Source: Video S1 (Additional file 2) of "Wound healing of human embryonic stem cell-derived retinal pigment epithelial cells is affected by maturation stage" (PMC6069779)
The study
The authors grow monolayers of these RPE cells for 9 or 28 days, scratch them with a pipette tip, and measure healing and intracellular calcium, spontaneous or after mechanical stimulation, either 15 min or about 7 days after wounding.

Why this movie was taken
It is an example of the mechanical stimulation test in a culture grown 9 days, scratched, then left 7 days (9d + 7d). Cells are loaded with the calcium dye Fluo-4 AM (greyscale, brighter when calcium rises). During the recording, one cell in the healed area is touched with a glass micropipette; the white arrow marks the site. Single panel, widefield fluorescence, room temperature. Recordings were made at 2 frames per second; the printed clock runs from 0 to 304 sec. The moment of touch and the scale are not given. Two cell lines were used (Regea08/017 and Regea08/023); which one is shown is not stated.

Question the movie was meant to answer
Does calcium change after one cell is touched, and if so in which cells, when and for how long?

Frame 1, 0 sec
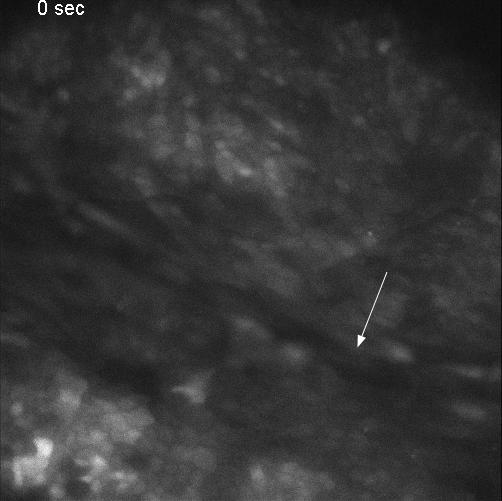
These retinal pigment epithelial cells have not been touched yet, seven days after a scratch removed part of their sheet and the survivors moved in to cover the gap. A broad diagonal band of dim, partly elongated cells lies between brighter areas of small, packed cells. The band is probably the healed strip, where cells have spread thin and not yet regained the compact epithelial form.

Cells normally hold cytosolic calcium near 100 nM by pumping it out across the plasma membrane and into the endoplasmic reticulum, so a small opening of channels can produce a large signal. In another human RPE line, ARPE-19, perforating one cell with a micropipette sends a calcium rise to its neighbours; a model of that wave combines stretch-sensitive channels near the touch, gap junctions that pass calcium and IP3, and a released ligand such as ATP acting on P2Y2 receptors (PMC4466493). Touching one cell here therefore tests whether the repaired tissue can sense force and share the signal.

The cell at the arrow is as dim as its surroundings. A few cells nearby, including an angular one at the strip's edge, and clusters outside the band are brighter, but one frame cannot tell resting from active cells: Fluo-4 is a single-wavelength dye, so thickness, dye loading or pigment could explain brightness as well as calcium. Only changes from here will be informative.

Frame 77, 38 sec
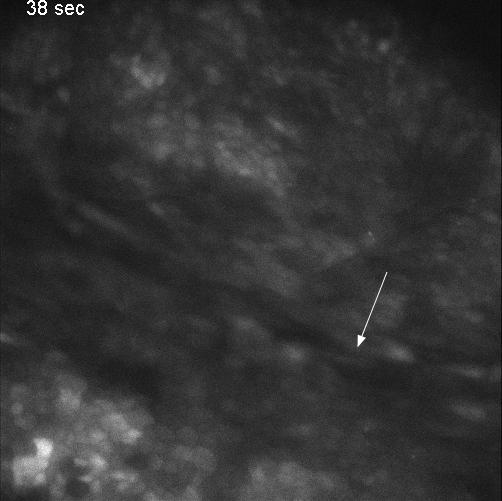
Single cells are raising and clearing calcium on their own, with no sign yet of a response to touch. An angular cell at the far edge of the healed strip, bright at the start, dims by 5 sec, peaks again at 10 sec and then declines, reaching background at about 25 sec. An elongated cell in the strip rises from about 12 sec, peaks at 16–18 sec and fades over the following 20 seconds, and a small cell near the packed cells peaks at 22 sec. Dye loading or thickness cannot change that fast, so these are calcium transients.

Probably IP3 receptors release calcium from the endoplasmic reticulum in bursts, and SERCA and plasma membrane pumps clear it over several seconds. The pulses come at different times in separated cells and no front spreads, so these look like independent spontaneous transients.

The cell at the arrow shows no rise. The brighter cell just beyond its far tip is not steady: it dims by about 20 sec and brightens again by 36 sec, so it is slowly cycling calcium before any touch, and later changes there must be judged against this.

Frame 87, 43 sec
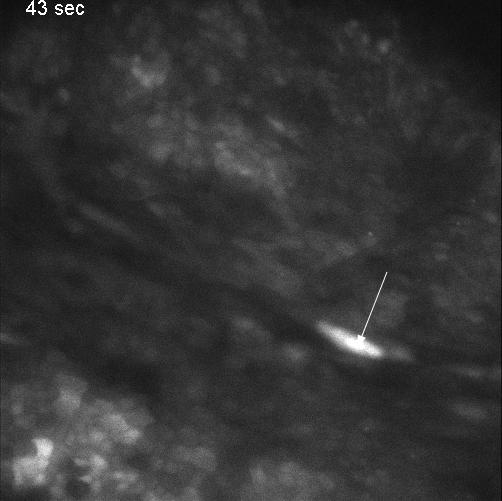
The cell at the marked site now floods with calcium, almost certainly because the pipette has touched it. A barely visible brightening at the site at 40–41 sec may be first contact or the pipette itself; by 42 sec the cell shines along its whole length, and it stays bright at 43 sec. Its outline is a narrow spindle lying along the healed strip, which supports the idea that cells here are still stretched rather than compact. Spontaneous transients were much weaker, so one arising here by chance is unlikely.

Calcium probably enters through stretch-sensitive channels or a small membrane tear, and IP3 receptors may amplify it by releasing stores. The cell filled within about a second, too quickly to show where the rise began, and its brightest part is close to the top of the display range, so the size of the peak is uncertain.

Neighbours have not joined in: the cell touching its far tip is no brighter than just before. In other cell layers, spread by IP3 or ATP can lag by seconds, so this does not yet rule out coupling.

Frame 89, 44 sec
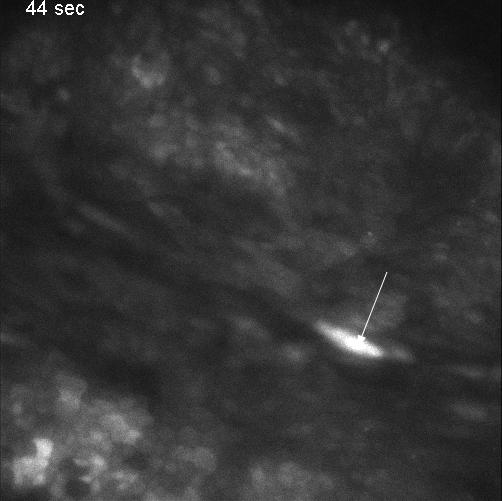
Calcium now seems to be rising in a second cell, the first hint that the touched cell's signal is being passed on. The touched spindle cell stays flooded with calcium, so entry or store release is still keeping up with the pumps. The broader neighbour along its flank was faint at 43 sec. By 44 sec it is brighter, including the part next to the touched cell. Out-of-focus glow could add to this in widefield, but the touched cell has hardly brightened and its opposite flank shows no matching rise.

The delay of about two seconds after the touched cell lit up would suit IP3 crossing gap junctions and opening the neighbour's stores, or released ATP acting on purinergic receptors; direct tugging by the pipette is also possible. The cell at the far tip remains unchanged, so contact alone does not guarantee an immediate response. Cells farther away are steady. One weak responder is not yet a wave.

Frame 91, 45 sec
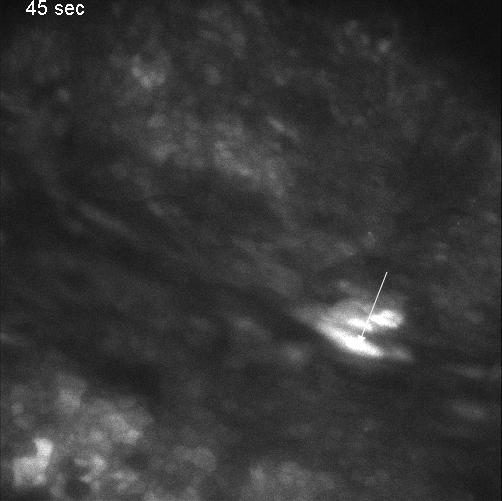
The calcium response has now clearly left the touched cell and recruited a small group on one flank, confirming that the weak rise at 44 sec was real. Within a second, two compact areas on that side become about as bright as the touched cell, with a dimmer rise around them and along its near tip. The "broader neighbour" may therefore be more than one cell, or one cell with local hot spots; widefield blur hides the borders.

Calcium simply leaking across from the touched cell should weaken with distance, yet the farther bright area is as intense as the nearer one. That favours regenerative release from each cell's own stores, probably triggered by IP3 through gap junctions or by ATP, though the pipette could also be pressing on these cells directly.

The spread is one-sided: the opposite flank stays dark, the far-tip cell is little changed, and distant cells are steady. Freely diffusing ATP alone would need uneven receptors or flow to explain this.

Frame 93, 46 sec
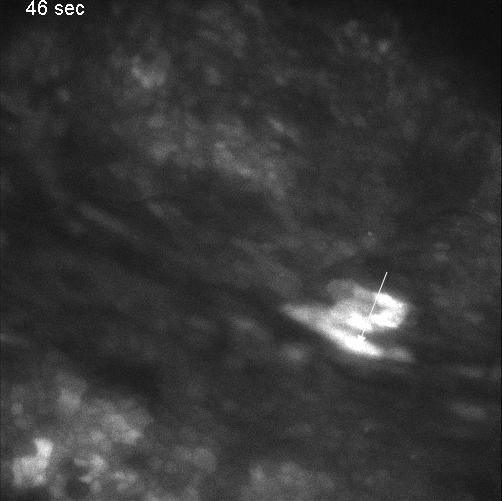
The calcium response is still spreading outward through the flank group, and the newest cells to join lie farther from the touched cell than those that lit up a second ago. The far rim of the group, barely raised at 45 sec, is now nearly as bright as the touched cell, and a rounded area beside it, probably another cell, shows a weaker rise. This outward order fits a regenerative relay, with each cell releasing its own stores, better than one simultaneous push by the pipette, though continued pipette movement could still contribute.

The bright rim curves around a dimmer centre, which could be a cell that has not responded or a thin region of one large cell. Calcium has also risen along the tapering near tip, in the touched cell or a spindle cell overlapping it.

The touched cell shows no recovery. The opposite flank stays dark, the far-tip cell remains only faintly bright, and distant cells are steady, so the response is still local and one-sided.

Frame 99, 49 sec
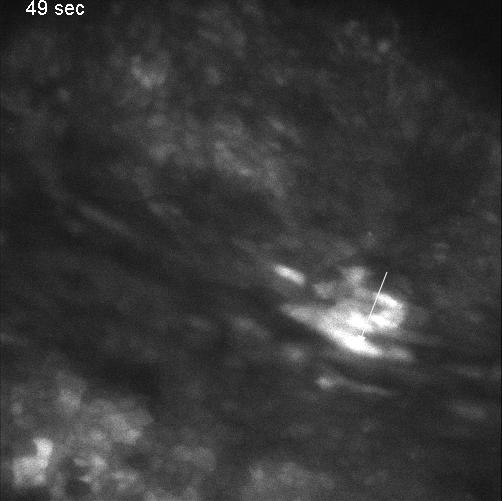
The calcium signal is now reaching cells on both sides of the touched cell, so the earlier one-sided pattern was partly a matter of delay. On the opposite flank, a cell with a rounded body and a long thin process is barely raised at 47 sec, then clear by 48 sec. On the other side, a short elongated cell lights up sharply at 48 sec, and two more patches brighten beyond the flank group by 49 sec.

Dim gaps separate some of these new responders from the bright group. Calcium passing visibly from cell to cell would not skip space, so this favours released ATP acting on cells with sensitive purinergic receptors. IP3 crossing through thin or weakly responding cells could look the same. Direct pushing by the pipette is unlikely at this distance and delay, about six seconds after the first rise.

The flank group's far rim has begun to dim slightly, probably as pumps start to clear calcium, while the touched cell's core stays near saturation. Most distant cells remain steady.

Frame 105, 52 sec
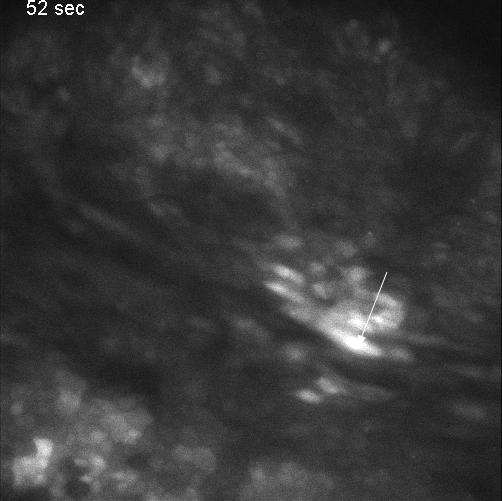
The response is now a travelling transient: cells farther out are still joining while earlier responders begin to clear calcium. By 51 sec a second elongated cell beside the short one that fired at 48 sec has lit up, and by 52 sec several small patches beyond the flank group are faintly raised. On the opposite flank, a compact cell next to the rounded one goes from faint at 51 sec to clear at 52 sec.

Behind this front, the flank group's rim and the first elongated cell dim, probably because SERCA and plasma membrane pumps now outpace release. The touched cell's core stays near saturation, which suits continued entry through a membrane injury or open channels.

Some late cells respond strongly and others weakly, so distance alone does not set the strength; receptor levels, store filling or coupling probably differ. Recruitment on both sides fits diffusing ATP, but gap-junctional IP3 remains possible. The thin process on the opposite flank fades while the rounded body stays bright, so these may be two cells, not one as I described.

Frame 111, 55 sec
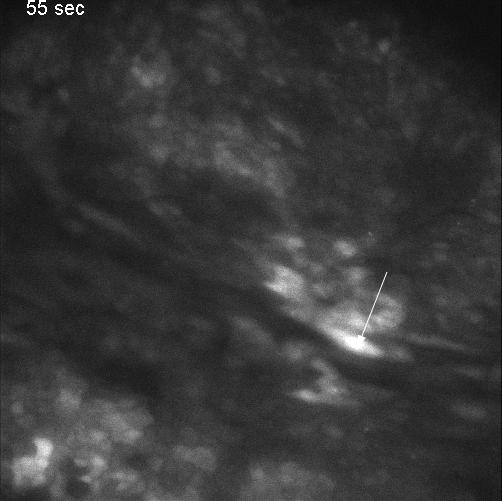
The wave is still recruiting cells around its edge while its centre recovers. From 52 to 55 sec, two patches at the outer edge of the flank side sharpen and brighten, and a thin cell lying along the strip beyond the touched cell lights up over more of its length. Meanwhile the flank group and the small cells just outside it keep dimming, so each cell seems to hold its peak for only a few seconds.

The order is not strictly outward. The gap between the two elongated responders fills in, and on the opposite flank a branch pointing back toward the touched cell brightens after the bodies farther out. These may be slower cells, perhaps with fewer receptors, or calcium spreading late into parts of cells already responding; blurred borders prevent a choice. Either way, a signal travelling cell to cell is not the whole story.

The touched cell is still the brightest, but about 13 seconds after its rise it has begun to dim from its maximum at 46–48 sec, to slightly below its level at 42 sec. Some of that maximum was glow from the flank group, but 42 sec came before the neighbours lit up, so calcium is probably starting to fall in it too.

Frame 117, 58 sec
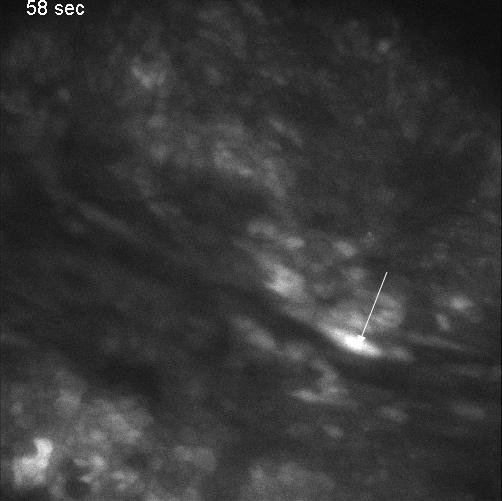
The calcium wave is still gaining cells at its outer edge, in several directions at once, but its growth is slowing. Past the flank group's far rim, a small compact cell begins to rise at about 55–56 sec, and a second, slightly farther out, is suddenly bright at 58 sec. On the opposite flank, two small cells farther out come up over the same seconds. Another joins beyond the first elongated responders by 58 sec. The tissue recruited so far reaches about two touched-cell lengths from the touch. About half of it had joined by 48 sec, so the signal was probably weakening or diluting as it spread.

The compact pair lies across a dim gap, which again favours released ATP over a visible cell-to-cell relay, though IP3 passing through weak responders remains possible. Yet this pair is about as far from the touched cell as the elongated cell that fired at 48 sec, so the wave is not an even ring. Coupling, receptor sensitivity or fluid movement probably differs with direction.

The flank group and earlier opposite-flank responders keep fading. The touched cell loses little: 16 seconds on, it still holds nearly nine-tenths of its rise at 42 sec, consistent with sustained entry or slow removal.

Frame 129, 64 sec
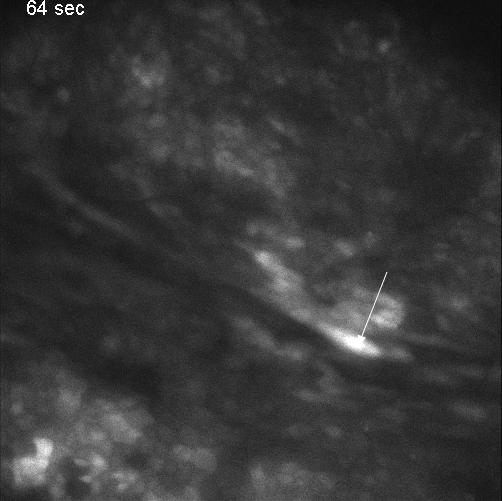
The wave is now fading over most of its reach, but the cells nearest the touched cell are rising again, so their response is more than one brief pulse. The flank group's far rim, which dimmed after about 46 sec, brightens again from about 60–62 sec and is strong by 64 sec. SERCA has probably refilled its stores enough for lingering IP3 or ATP to trigger a second release; renewed release from the touched cell could do the same.

The stretch between the touched cell and the elongated responders also fills in, while the outer end of those responders lights up by 60 sec. This could be late calcium spread within long cells or a slower overlapping cell.

Far along the healed strip, a long thin cell brightens over more of its length from 59 sec, though a spontaneous transient is possible. The opposite-flank cells reach a low between about 61 and 63 sec and the compact pair fades, so clearance dominates there.

The touched cell brightens very slightly from 58 to 64 sec, which glow from the flank group could explain, and it remains near nine-tenths of its initial rise. Sustained entry or damage stays likely.

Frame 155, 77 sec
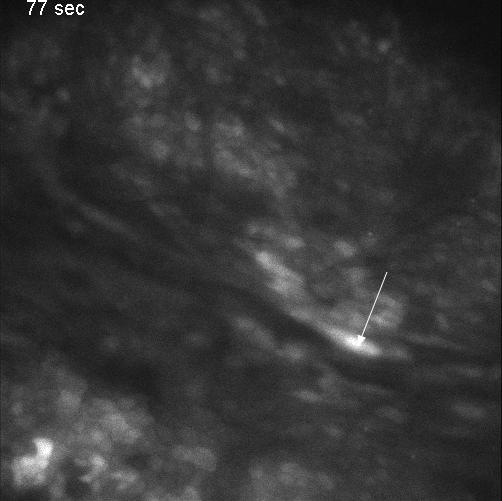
Cells on both sides of the touched cell fire a second calcium pulse together, loosely in step. The flank group's rim peaks at about 65 sec, its core and the near tip at 67–69 sec, the rounded cell and thin process on the opposite flank at 67–68 sec, the branch there and the elongated responders at 69–70 sec, and a small cell in the dim gap between the groups at 71 sec. A thin cell farther along the strip peaks at 66 sec. Most then fade by 77 sec.

There is no clean outward front, yet these cells first peaked over about nine seconds and now peak within about six. That suggests a shared second trigger, such as renewed ATP release or IP3 passing through gap junctions, rather than each store refilling on its own clock, although similar refilling times could give much the same result. In wounded corneal endothelium, too, many cells oscillate through IP3 signalling after the first wave (PMC6409003). Two cells far along the strip, peaking near 67 and 71 sec, have no visible link to the group and may be spontaneous.

The touched cell now clears calcium clearly: it holds about 70% of its initial rise at 77 sec, 35 seconds after touch. Slower entry or a resealing membrane could explain this, as could loss of dye.

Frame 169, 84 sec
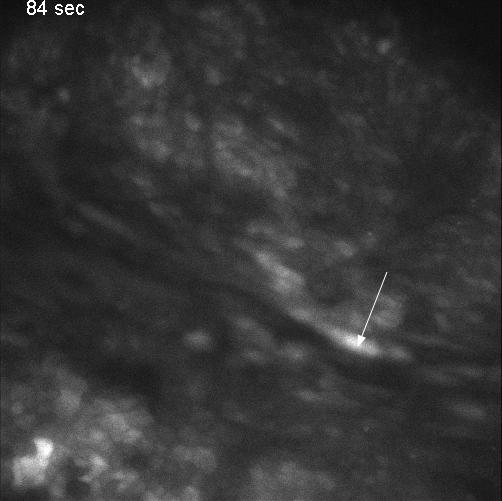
Calcium is still being cleared around the touched cell, but many responders give a third, smaller pulse on the way down. The flank group's rim and core and the rounded opposite-flank cell peak again weakly at about 79–81 sec, and the first elongated responder at 84 sec. Each pulse is weaker than the one before, as expected if IP3 or ATP is running down while SERCA and plasma membrane pumps keep working.

A rounded cell on the opposite flank, well out in the healed strip and apart from other bright cells, is barely raised at 80 sec, clear by 82 sec and brighter at 84 sec. With no visible front leading to it, a spontaneous transient is as likely as a delayed response to dilute ATP.

The cell at the touched cell's far tip also brightens modestly toward 84 sec. It made similar small swings before touch and through the wave, so this is probably its own cycling, perhaps modified by the touched cell.

The touched cell keeps losing calcium alongside its neighbours, from about 70% to 57% of its initial rise. It is therefore still able to lower calcium, unless dye is leaking out.

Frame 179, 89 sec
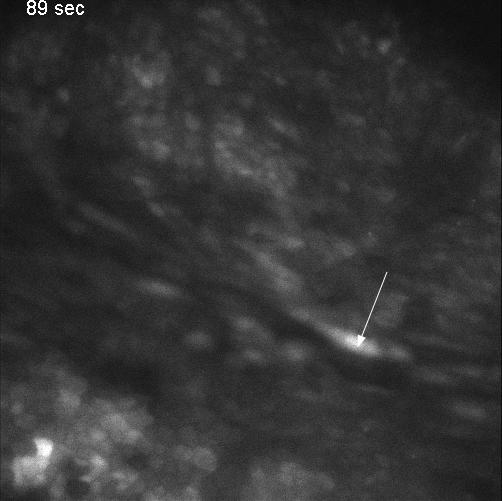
Clearance now dominates around the touched cell, although single cells in the healed strip still fire. The elongated responders lose much of their remaining brightness between 84 and 89 sec, and the flank group and a thin cell farther out on the opposite flank fade too. Probably IP3 or ATP has dropped too low to keep reopening stores, letting SERCA and plasma membrane pumps win.

The rounded opposite-flank cell that rose at 80–84 sec is already falling, so its pulse lasts only several seconds, similar to the transients before touch. Farther along the strip, an elongated cell is near background at 88 sec and clear at 89 sec. No bright cells link the two, so spontaneous release is plausible, though a late response to dilute ATP remains possible.

The touched cell keeps dimming, but more slowly than before, to a little over half of its initial rise. Its neighbours are returning to baseline over the same seconds, so the touched cell either takes in more calcium or pumps less of it away.

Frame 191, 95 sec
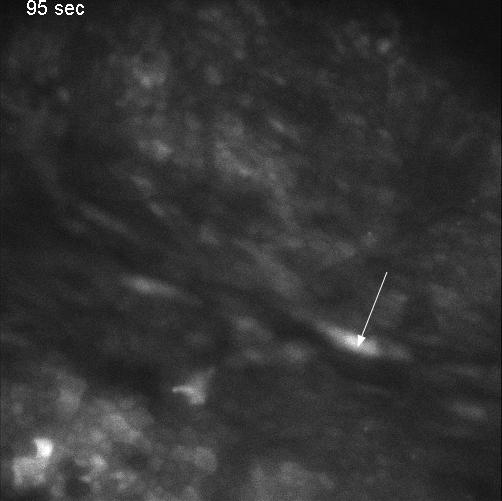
Single cells at the margins of the healed strip are still releasing calcium while the area around the touched cell clears it. An angular cell beside the packed cells is near background at 91 sec, shows a small spot at 92 sec, fills its body by 93 sec and its pointed processes by 94 sec. This growth from one spot over about two seconds suggests that local store release, probably through IP3 receptors, spreads by recruiting more receptors. It is the same angular cell that fired before touch, so a spontaneous transient is more likely than a late ATP response, and no front leads to it.

The elongated cell farther along the strip peaks around 90–91 sec and fades gradually, so release is faster than pumping.

The elongated responders keep fading, and the far-tip neighbour dims. The touched cell has now lost about half of its initial rise, mostly between 66 and 90 sec, and its decline is levelling off. Part of the load has been removed, but a remaining leak or weakened pumping probably keeps calcium well above the level before touch.

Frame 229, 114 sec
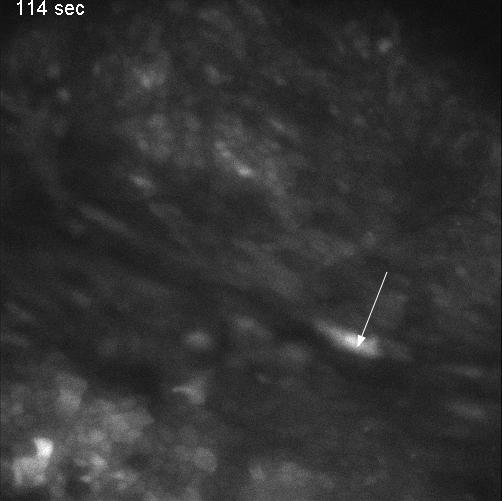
Local calcium release now continues away from the touched cell, without a wave to organise it, and the active cells are repeating themselves. The angular cell gives two more pulses after the one at 94 sec, peaking at about 104 and 114 sec, each weaker than the last. A spacing of about ten seconds suits cycles of IP3-receptor release and SERCA refilling that slowly run down. The rounded cell in the strip that fired at 84 sec rises again from about 108 sec and peaks at 114 sec, so it too is an oscillator. The elongated cell along the strip, by contrast, fires once and clears by about 104 sec.

At the same time, a narrow cell among the packed cells on the other side of the strip brightens from about 104 sec and remains up. These cells keep their own rhythms and no front links them, so spontaneous release is more likely than shared ATP, though late responses cannot be excluded.

The far-tip neighbour fades while the touched cell stays bright, which suggests that they are separate cells. The touched cell has almost stopped dimming, at a little under half of its initial rise 72 seconds on. This plateau suggests that persistent entry now roughly balances removal.

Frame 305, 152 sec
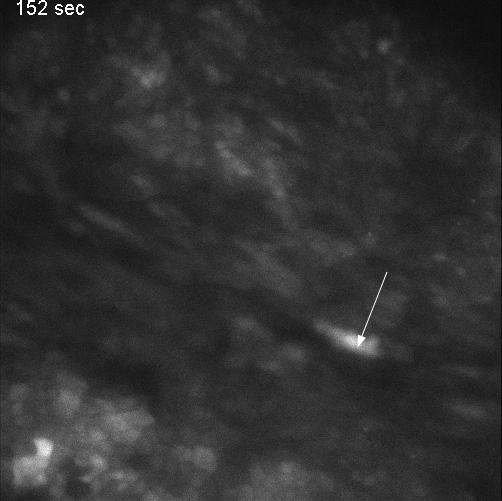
The tissue is returning to a quiet baseline, with only the touched cell still holding high calcium. The rounded cell that was rising at 114 sec is nearly gone by 122 sec, and the angular cell fades more slowly, merging with its surroundings by about 133 sec. The narrow cell among the packed cells across the strip also declines over these seconds. SERCA and membrane pumps are probably emptying each cytosol, with differing rates reflecting how long release or entry continues in each cell.

Spontaneous-looking activity has not stopped entirely. A thin process or cell on the packed side of the strip brightens modestly by 146–152 sec, and a small patch across the dim gap on the opposite flank rises weakly by 152 sec. No front links them.

The touched cell remains bright 110 seconds after its rise and dims by only a few percent. The packed cells, which show no response, dim by about as much over the same time, so bleaching is enough to explain it. Calcium in the touched cell is therefore probably holding at a raised plateau.

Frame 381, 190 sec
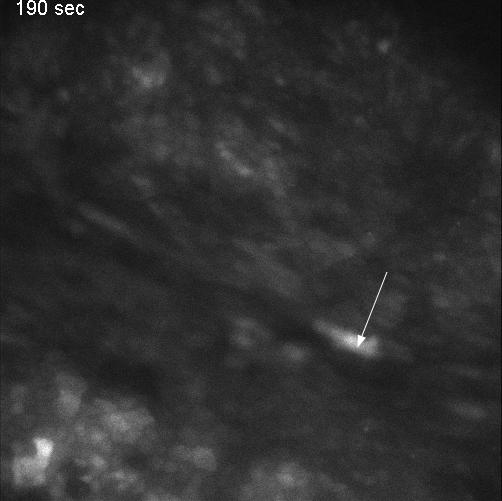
The tissue stays close to baseline, and the calcium changes that remain are small, local and unsynchronised. The thin process on the packed side of the strip, raised at 152 sec, fades over the next 10 to 20 seconds and is dim by 190 sec. SERCA and membrane pumps have probably overtaken a brief store release there.

In the healed strip, across a dim gap from the touched cell, a small rounded cell or pair of cells brightens between 184 and 190 sec. No front leads to it and the cells around it stay dim, so a spontaneous IP3-driven transient is likelier than a new relay from the touched cell, which shows no fresh rise.

The touched cell is still by far the brightest cell in the strip 148 seconds after its rise, and it dims no faster than unresponsive packed cells, as expected from bleaching alone. Its calcium is therefore probably steady above the level before touch. Because it has kept its dye, it has not simply burst; slow entry through an incompletely sealed membrane, or weakened pumping, remains the best guess.

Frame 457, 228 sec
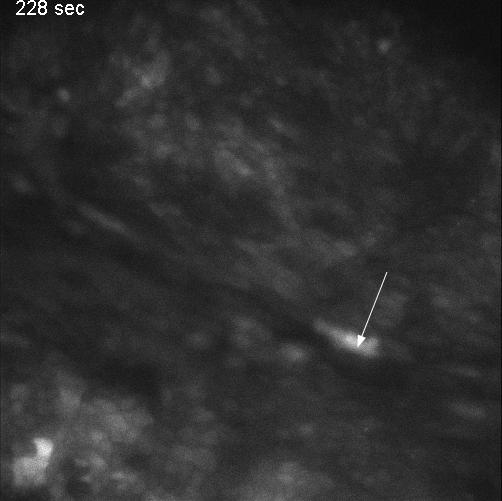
Small groups of cells in the healed strip are still cycling calcium, and several are repeat firers. The rounded cell that fired at 84 and 114 sec fires again: it is faint at 196 sec, peaks at about 201 sec, weakens by 210 sec, rises again to a smaller peak near 219 sec and is nearly down by 228 sec. A small cell near the packed cells that fired at 22 sec, before touch, gives a similar pulse at 217 sec. The rounded cell nearest the touched cell, across the dim gap, pulses at about 225 sec. SERCA probably refills each store enough for IP3 receptors to reopen after pauses of seconds to minutes.

These pulses follow no outward order, and one comes from a cell that was active before the pipette arrived. They therefore look like intrinsic activity rather than the tail of the wave. A faint patch farther out along the strip rises by about 211 sec, so a short relay between neighbours is possible, but weak responders could also line up by chance.

The touched cell barely changes 186 seconds after its rise, so its raised calcium persists.

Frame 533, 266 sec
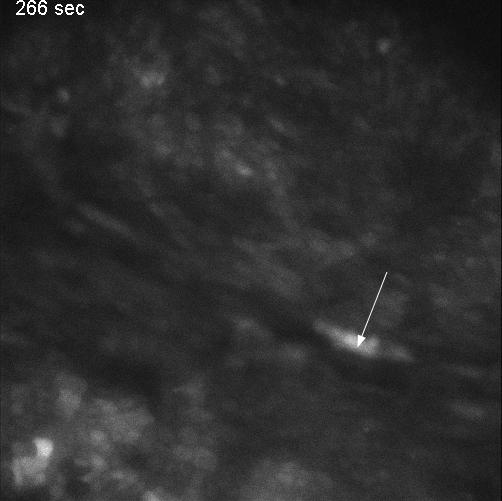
Cells with a record of spontaneous activity are firing again. The angular cell at the strip's edge gives pulses peaking at about 237, 249 and 258 sec and is nearly gone by 266 sec. This repeats its volley at 94, 104 and 114 sec, with three pulses about ten seconds apart, the first the strongest. Such a stereotyped pattern fits an intrinsic cycle of IP3-receptor release and SERCA refilling better than a late ATP response. The rounded cell in the strip also pulses again near 243 sec.

The far-tip neighbour of the touched cell, quiet since about 120 sec, rises from 244 sec, peaks at 251 sec, falls by 260 sec and is rising again at 266 sec. The touched cell shows no matching surge, which supports their being separate cells. Calcium or IP3 from the loaded cell could be prompting these pulses, but this neighbour also cycled before touch, so spontaneous release is at least as likely. The thin process on the opposite flank, part of the first wave, brightens weakly near 256 sec.

The touched cell remains bright 224 seconds after its rise, with no sign of further clearance beyond bleaching.

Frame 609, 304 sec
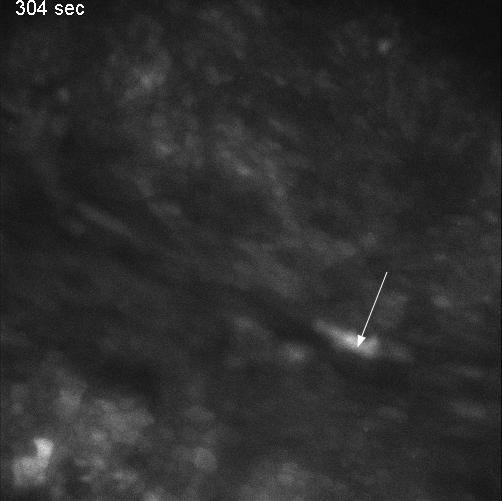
The tissue ends the recording near baseline, with a few cells still cycling calcium and the touched cell still loaded. The far-tip neighbour peaks at about 267 sec, falls by 278 sec, peaks again at 290 sec and fades by 304 sec. It repeatedly clears calcium beside a loaded cell, so no steady leak through gap junctions is raising it; brief store releases, as before touch, fit better.

The rounded cell across the dim gap brightens again, peaking near 291 sec, and is still raised at 304 sec. A small cell beyond the touched cell's flank and a rounded cell at the packed edge are also modestly brighter near the end, with no front linking them.

Touch therefore triggered a local wave in the healed strip with up to three pulses, lasting under a minute, on top of spontaneous activity that was present before and continued after. The touched cell cleared about half of its rise by about 95 sec, then stayed on a plateau: any later dimming is no more than bleaching explains, 262 seconds after the rise. This favours incomplete repair, with continued entry or impaired pumping; full recovery was not captured.

